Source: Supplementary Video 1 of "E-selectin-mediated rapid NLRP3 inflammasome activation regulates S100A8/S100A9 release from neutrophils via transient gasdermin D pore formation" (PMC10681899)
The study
The authors ask how neutrophils release the cytosolic alarmin S100A8/S100A9 when exposed to E-selectin, an adhesion molecule of inflamed endothelium, and test whether inflammasome components, inflammatory caspases and the pore-forming protein gasdermin D have a part in it.

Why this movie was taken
It compares isolated bone marrow neutrophils from wild-type mice (left panel, "WT") and mice lacking caspase 1 and caspase 11 (right panel, "Casp1-/-Casp11-/-"). Cells settled on poly-L-lysine-coated glass and received soluble recombinant mouse E-selectin (1 µg/ml). Per the methods, cells were loaded with Cell Tracker Green CMFDA (green), and propidium iodide (PI), a dye used to track membrane pores, was in the medium; magenta is presumably PI, as the caption gives no colour key. Live confocal microscopy, one frame every 20 s for 20 min; the printed clock is in minutes (00:00 to 20:00). Scale bar 5 µm.

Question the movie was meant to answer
Does the PI signal in the cells change during E-selectin exposure, and does it differ between the two genotypes?

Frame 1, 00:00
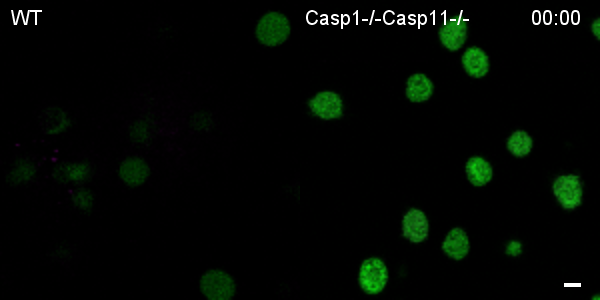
These are mouse neutrophils, short-lived cells whose cytosol is packed with S100A8/S100A9. This alarmin lacks a secretion signal, so it must leave by an unconventional route. In inflamed vessels, E-selectin engages neutrophil glycoprotein ligands such as PSGL-1 and starts signalling; here soluble E-selectin supplies that cue without flow or endothelium. In other settings, caspase-1 or caspase-11 cleaves gasdermin D, whose N-terminal fragments assemble into plasma membrane pores wide enough for small proteins. Intact membranes exclude PI, which brightens on binding nucleic acid, so its entry would report permeability; losing both caspases tests whether they are needed.

At the start, neither genotype shows clear PI filling of a cell, so most membranes appear closed to the dye. The caspase-deficient neutrophils are rounded and hold CMFDA throughout the cell body, as expected of intact cytosol. A few wild-type cells are similarly round and filled, but several are faint and one retains only a crescent of dye. They may lie out of the focal plane, have loaded poorly or already have lost cytosol; one frame cannot decide. The few PI specks among them are much smaller than nuclei, possibly debris or local dye binding. The genotypes therefore start unequal in CMFDA, making each cell's PI change over time the fairer comparison.

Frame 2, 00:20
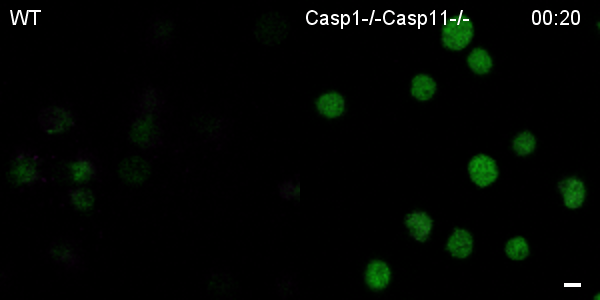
The wild-type neutrophils show a faint PI haze at the edges of several cells, including those in the left-hand cluster, but none has the strong nuclear filling expected of a widely permeable cell. This could be early, limited dye entry or binding at the surface, and it is too weak to call pore opening yet. The caspase-deficient neutrophils remain round, CMFDA-filled and without evident PI.

Three round wild-type cells lose most of their CMFDA signal within 20 s, yet none fills with PI. Simultaneous leakage is possible, but a focal shift is likelier: several faint wild-type neighbours become clearer at the same time, and caspase-deficient cells change apparent size in both directions, one small profile growing to nearly full width. This supports the earlier suggestion that some faint wild-type cells were simply out of plane, so CMFDA dimming alone cannot be read here as cytosol loss.

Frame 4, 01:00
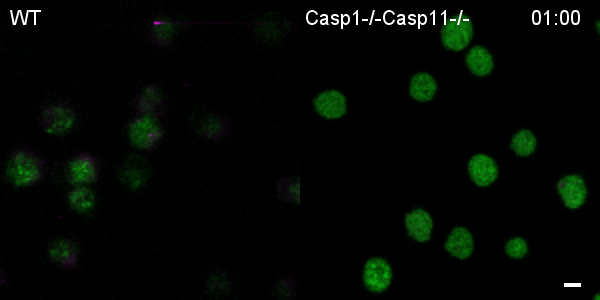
The wild-type neutrophils now carry a PI haze that has strengthened over two successive frames, often on one side of the cell, but no nucleus fills with dye. This could be the start of slow, limited entry through a few small pores. However, CMFDA rises in many of the same cells, and washed-out cells should not regain it, so better focus probably contributes to both signals. A slightly brighter wild-type background adds to that doubt. Sharp PI specks come and go between frames, and the brightest is streaked along a scan line, so they look like drifting particles rather than pores.

A few round wild-type cells stay dim without PI while neighbours brighten, which fits cells lying at different heights better than synchronous leakage.

The caspase-deficient neutrophils keep their CMFDA and remain essentially PI-free. One has a tiny, faint PI patch at its edge, too weak to show permeability. The genotype difference is therefore suggestive, not yet secure.

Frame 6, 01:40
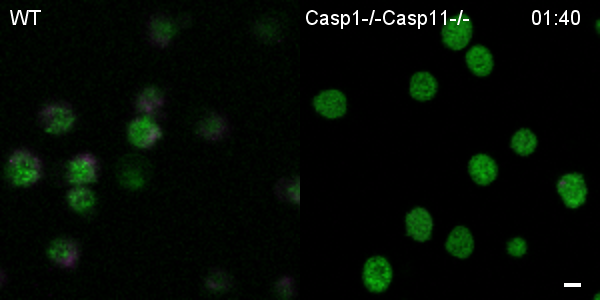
The wild-type neutrophils are taking up or binding PI at an increasing pace, and the dye now sits in a stable pattern rather than in passing particles. PI roughly doubles in most cells between 01:00 and 01:40 and stays on the same side, while the sharp specks again come and go. That side differs from cell to cell, so a simple offset between channels cannot explain it. In two cells of the left-hand cluster the dye faintly outlines the rim around a darker centre, perhaps because PI is reaching parts of the nucleus, although a locally altered surface remains possible.

Slow entry through a few pores is plausible, but no cell fills abruptly. CMFDA rises by about half in the same cells and the wild-type background rises too, so a focus or signal-level change accounts for part of the PI gain, though probably not all. The rising CMFDA gives no sign of bulk cytosol loss.

The caspase-deficient neutrophils keep their CMFDA and show no general PI uptake. The large one retains its small edge patch, which brightens without spreading, so it is probably real local binding or damage. The genotype difference persists without proving pores.

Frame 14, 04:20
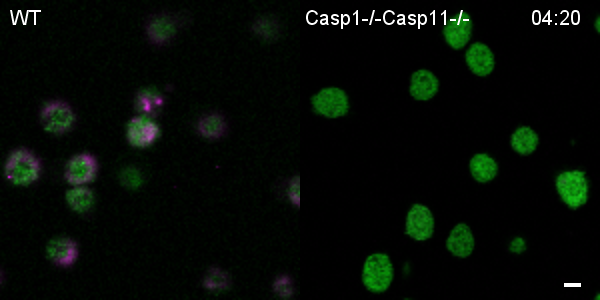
The wild-type neutrophils are now taking up or binding PI progressively, and slow entry through limited membrane pores has become the better explanation. PI strengthens over minutes while CMFDA holds or falls slightly in the same cells, so better focus no longer accounts easily for the rise. The brightest cell of the central pair gains PI across one side, and others build theirs into broader peripheral crescents. Its upper partner develops two bright PI foci that stay in place and intensify from about 02:40, perhaps nuclear lobes reached by the dye, although local surface binding remains possible. Uptake is uneven: one faint, CMFDA-positive neighbour shows almost no PI.

No wild-type cell swells or floods abruptly, as in overt lysis. The modest CMFDA decline falls mostly in one step near 03:00, when PI dims too, so it is probably a shared focus or signal change rather than leakage.

The caspase-deficient neutrophils keep CMFDA without general PI uptake. The large one's edge patch brightens until about 03:00, then drops to a trace by 04:00 while the cell broadens; it never spreads, so it was not growing permeability and may have been bound debris or a small wound that closed. The widening difference fits caspase-dependent pore opening, without identifying gasdermin D.

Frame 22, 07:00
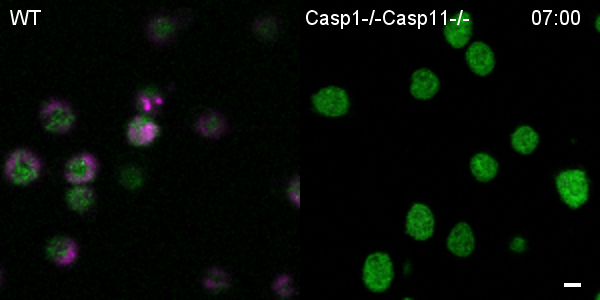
The wild-type neutrophils keep accumulating PI, fastest just after 04:20: between 04:20 and 05:00 most cells brighten by about half, and the dye comes to outline rings in both left-hand members of the cluster, each around a CMFDA-rich centre. Mouse neutrophils commonly have ring-shaped nuclei, so this is probably PI reaching nuclear chromatin, and the fixed paired foci in the central pair's upper cell fit segmented lobes. CMFDA rises over the same 40 s, so a better signal accounts for part of that step.

All cells then dim together around 06:40 in both PI and CMFDA and are still recovering at 07:00. Nucleic-acid-bound PI should not leave many cells at once, so this dip is probably a focus or signal change and not repair or pore closure. Despite it, PI relative to CMFDA is higher in every cell than at 04:20, so slow, uneven permeability continues.

The faint wild-type neighbour gains only a trace of PI, glimpsed as a weak ring near 05:00 to 06:00. No cell swells or bursts.

The caspase-deficient neutrophils keep their CMFDA and remain free of general PI uptake, while one develops a notch in its outline, as a living cell might. The genotype difference persists.

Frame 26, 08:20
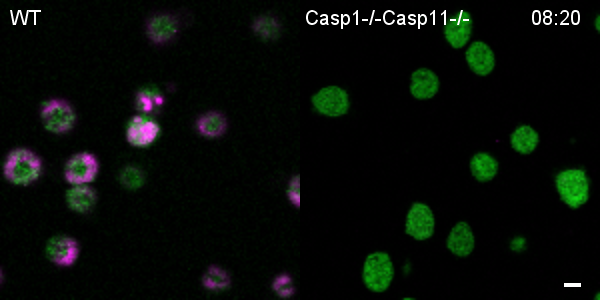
The wild-type neutrophils rapidly regain and then exceed their earlier PI, which confirms that the 06:40 dip was not pores closing. From 07:00 to 08:20 most cells brighten by more than half, and CMFDA recovers less, so part of the gain is new dye entering. The brighter cell of the central pair gains PI until it occupies most of the cell. In the left-hand cluster, the two rings established earlier become strong around their CMFDA-rich centres, and the neighbouring arcs sharpen. Stable, ring-shaped accumulation fits dye on nuclear chromatin, though surface binding is not excluded.

CMFDA persists as PI rises, without swelling or bursting, which fits limited permeability rather than lysis. The response stays uneven: the ring-bearing cell's lower partner holds about a third as much PI, and the faint neighbour far less, yet both gain in proportion. They are therefore probably slow or partly out of plane rather than impermeable.

The caspase-deficient neutrophils remain CMFDA-filled and free of general PI uptake, strengthening the case that this uptake needs caspase-1, caspase-11 or both.

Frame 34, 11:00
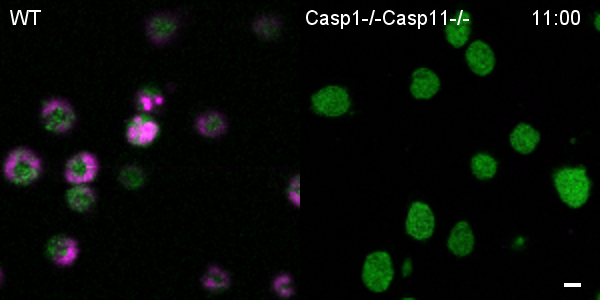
The wild-type neutrophils slow their PI uptake, holding the dye in the same places from 08:20 to 11:00. The rings, arcs and paired foci keep their shape and position, and only the brighter central cell and the ring-bearing cell brighten slightly. CMFDA in the same cells is about a tenth lower than at 08:20, when both signals were high, so the flat PI probably hides a small continuing gain. The stability fits PI bound to nuclear chromatin better than loosely adhering dye. Entry may have slowed because few pores stay open or the membrane is being repaired, but the brightest pixels of the central cell have reached the display limit and cannot show further gain. The faint neighbour gains a little yet remains far below the others, so the response stays uneven.

The caspase-deficient neutrophils still exclude PI while subtly remodelling their outlines, and two small profiles change in opposite directions, probably as parts of cells enter or leave the focal plane. Most of them hold their CMFDA unchanged, so bleaching there is negligible. The small wild-type decline could be focus or slight leakage, and S100A8/S100A9 release is untested here.

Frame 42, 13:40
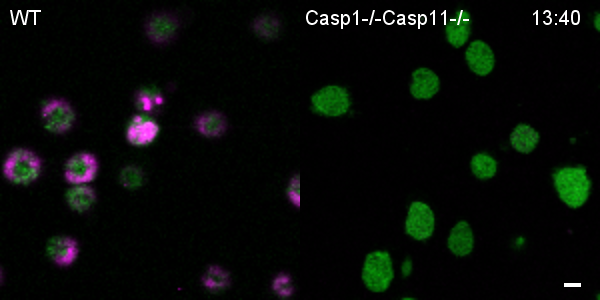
The wild-type neutrophils continue to take up PI beneath a shared flicker. All cells dim together from 12:00 to 12:40, in CMFDA as well as PI, and recover by 13:20 in the same rings, arcs and paired foci; chromatin-bound dye would not leave and return in step, so this is a focus or signal change. At 13:20 PI stands about a fifth above 11:00 while CMFDA is almost equal, so entry has gone on slowly in bright and faint cells alike, before a smaller dip at 13:40. The faint neighbour now shows a weak ring, suggesting low uptake rather than an intact barrier. Unchanged cell size and visible CMFDA again argue against lysis.

One caspase-deficient neutrophil begins to lose membrane integrity. A faint CMFDA-positive bulge appears beside the round cell near the large right-hand one at about 11:20 and persists, dimmer, at 13:40, probably a membrane bleb. The cell then loses about 15% of its CMFDA by 13:00, while its neighbours lose almost none, and its weak PI signal climbs from about 12:00. Partial loss of cytosolic dye together with PI entry fits limited leakage, by a route that cannot need caspase-1 or caspase-11. The other caspase-deficient cells still exclude PI.

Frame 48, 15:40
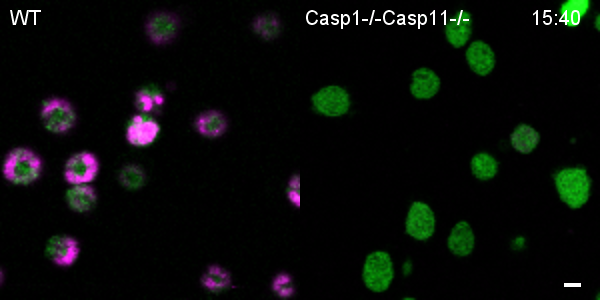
The wild-type neutrophils are clearly still accumulating PI, not holding a plateau. From 13:40 to 15:40 most cells brighten by about a third, in the same rings, arcs and paired foci, while CMFDA rises much less. Against 11:00, when CMFDA was nearly the same, PI is about 45% higher. The ring's lower partner and the faint neighbour share in the gain, so slow permeability has persisted for many minutes across the field. The brightest nuclei are partly at the display limit and understate it. No cell swells or bursts.

The one permeable caspase-deficient neutrophil keeps gaining PI, and a darker cleft begins to separate brighter regions, probably nuclear lobes reached by the dye. After its earlier loss, its CMFDA holds steady and a faint bleb remains beside it, so its leakage appears limited rather than lytic. Its neighbours remain PI-negative, so a general signal shift is unlikely; spontaneous neutrophil death or caspase-1/11-independent damage is the likely cause.

Another caspase-deficient cell enters at the upper right, strongly CMFDA-filled and without evident PI. It advances a few micrometres per minute while neighbours stay put, suggesting active crawling by an intact cell. The genotype difference remains large but is no longer absolute.

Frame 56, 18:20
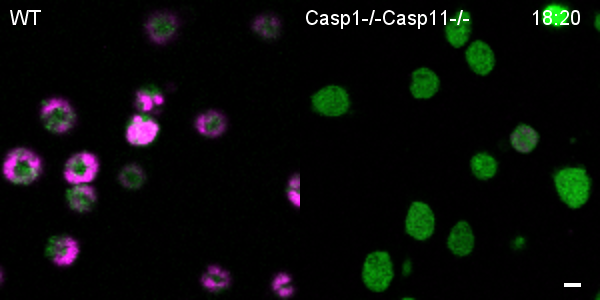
The wild-type neutrophils add more PI, though more slowly: a shared dip around 17:00 to 17:40 recovers by 18:20 to about an eighth above the 15:40 level, with CMFDA essentially equal. The rings, arcs and paired foci keep their places. The faint neighbour gains proportionally most, about a third, and its PI now forms a weak but definite ring, so it is a low or late responder rather than an impermeable cell. CMFDA stays level while PI climbs and no cell swells, which again argues for small, lasting permeability rather than lysis.

The single PI-positive caspase-deficient neutrophil gains by more than half in this interval, and its dye resolves into bright lobes separated by a dark cleft, as expected of a segmented nucleus. It keeps its size and the CMFDA left after its earlier partial loss. Its neighbours still exclude PI, so this remains an isolated, caspase-1/11-independent loss of membrane integrity.

The CMFDA-bright caspase-deficient cell stays nearly still until about 17:00, then moves some 6 to 7 µm within a minute and becomes more compact while adjacent cells stay put. Such stop-and-go movement favours active crawling over drift and, with no visible PI, suggests a living, intact cell.

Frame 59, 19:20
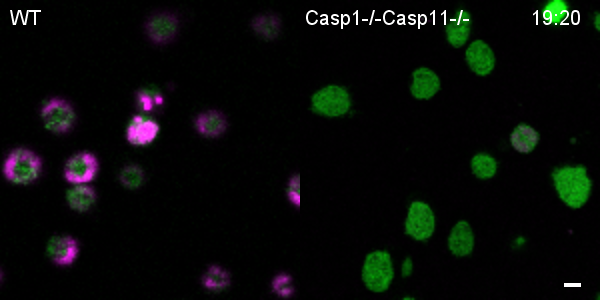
The wild-type neutrophils add no clear PI in this minute. Their signal dips at 18:40, returns by 19:00 to about its 18:20 level and dips again by 19:20, while the rings, arcs and paired foci stay in place. Pores opening and closing could not strip and restore chromatin-bound dye in many cells this fast. PI falls by nearly the same fraction in bright and faint cells, and CMFDA falls with it, strongly in some cells and less in others, so the whole recording is flickering through its focus or signal level. The caspase-deficient panel does not dip, which means that brightness comparisons between genotypes at a single frame are unsafe, although the long-term trends are not. No wild-type cell swells or bursts.

The lone PI-positive caspase-deficient neutrophil holds its lobed dye pattern and its remaining CMFDA, gaining only slightly, so its permeability seems limited. Its neighbours still exclude PI. The large one nearby slightly reshapes its upper edge, and the CMFDA-bright cell draws back a little toward the field edge and then stays put, probably reflecting active cytoskeletons in intact cells.

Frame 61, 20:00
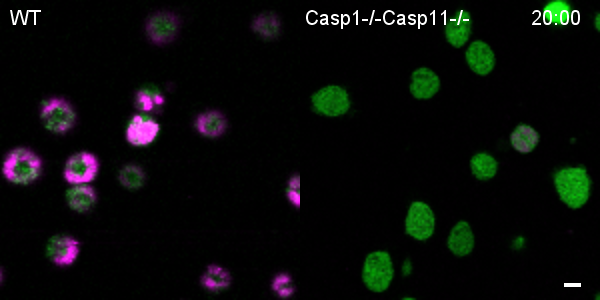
The wild-type neutrophils recover from the 19:20 dip in the same rings, arcs and paired foci, ending close to their 18:20 to 19:00 level, so any leveling of uptake is confined to these last two minutes and may partly reflect the display limit. The faint neighbour's weak ring returns too, and the ring-bearing cell's lower partner keeps its PI, fitting low uptake rather than none. CMFDA remains and no cell bursts.

The lone PI-positive caspase-deficient neutrophil gains a little more, its two bright lobes now sharply parted by a dark cleft, so dye is still reaching its nucleus. Its neighbours still exclude PI, while the large one slightly reshapes its edge, as a living cell would.

Over 20 min, wild-type cells gained PI gradually and, apart from a slow spell near 08:20 to 11:00, almost throughout, against one clear caspase-deficient exception. This supports limited, non-lytic permeability that largely depends on caspase-1, caspase-11 or both. Without an unstimulated control, and with CMFDA unequal from the start, the movie alone cannot assign it to E-selectin or gasdermin D, or show S100A8/S100A9 release.

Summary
S100A8/S100A9 lacks a secretion signal, so neutrophils need an unconventional way to export it. In other settings, caspase-1 or caspase-11 cleaves gasdermin D, which forms plasma membrane pores. PI entry reports permeability, and the dye brightens on nucleic acid.

At 00:00 neither genotype shows clear PI filling. Wild-type neutrophils show a weak PI haze by 00:20 that doubles from 01:00 to 01:40, although a focus change confounds this early rise. By about 05:00 PI outlines rings, arcs and paired foci, probably ring-shaped or lobed nuclei, and these strengthen to 08:20. Uptake slows from 08:20 to 11:00, then continues: PI rises by about 45% from 11:00 to 15:40 and another eighth by 18:20, at nearly constant CMFDA, before leveling in the last two minutes. Shared dips affect both dyes and are focus or signal changes. Wild-type cells keep CMFDA without swelling or bursting, which fits limited permeability better than lysis.

Most caspase-deficient neutrophils exclude PI throughout, and some change shape. One blebs at about 11:20, loses about 15% of its CMFDA by 13:00 and takes up PI from about 12:00 to the end. Alarmin release was not measured.

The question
Yes to both parts: PI rises in the wild-type neutrophils, strongly in some and weakly in others, whereas nearly all caspase-deficient cells exclude it. The frames at 01:40, 05:00, 08:20, 15:40 and 20:00 show the wild-type gain, and those at 13:40, 15:40 and 20:00 the single clear caspase-deficient exception. The movie answers clearly for these two fields, but only partly for the mechanism. It supports a need for caspase-1, caspase-11 or both. It cannot separate the two, identify gasdermin D or, without an unstimulated control, assign the uptake to E-selectin. The few cells, unequal starting CMFDA, display limit in the brightest nuclei and flickering wild-type signal limit quantification; replicate fields are needed.

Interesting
1. Wild-type uptake is slow, uneven and long-lasting. Even the faintest cell's PI roughly doubles after 11:00. Few open pores, or a balance of opening and repair, could keep entry slow; PI accumulation cannot show closure, because bound dye stays. Repair of gasdermin D pores is known in other cells (PMC12501301), whereas neutrophils activated with nigericin or ATP did not form gasdermin D pores in the plasma membrane (PMC7200749). A second impermeant dye added late would test whether pores remain open, and blocking ESCRT-III would test repair.

2. One caspase-deficient neutrophil blebs, loses some CMFDA and then fills its lobed nucleus with PI without changing size much. The sequence is fairly certain; the cause could be spontaneous death, damage or another pore pathway. It also shows that leakage can lower CMFDA, a loss not evident in wild-type cells while their PI rises from 11:00 to 18:20. Unstimulated double-knockout cells, annexin V and inhibitors of other death pathways could distinguish these.

3. PI-negative caspase-deficient neutrophils reshape, and one moves in stop-and-go fashion, whereas PI-positive wild-type cells largely hold their outlines. Permeability may impair the cytoskeleton, but I have low confidence: focus and adhesion could differ. Three-dimensional imaging of actin, calcium and PI, with gasdermin D-deficient cells, would test this.

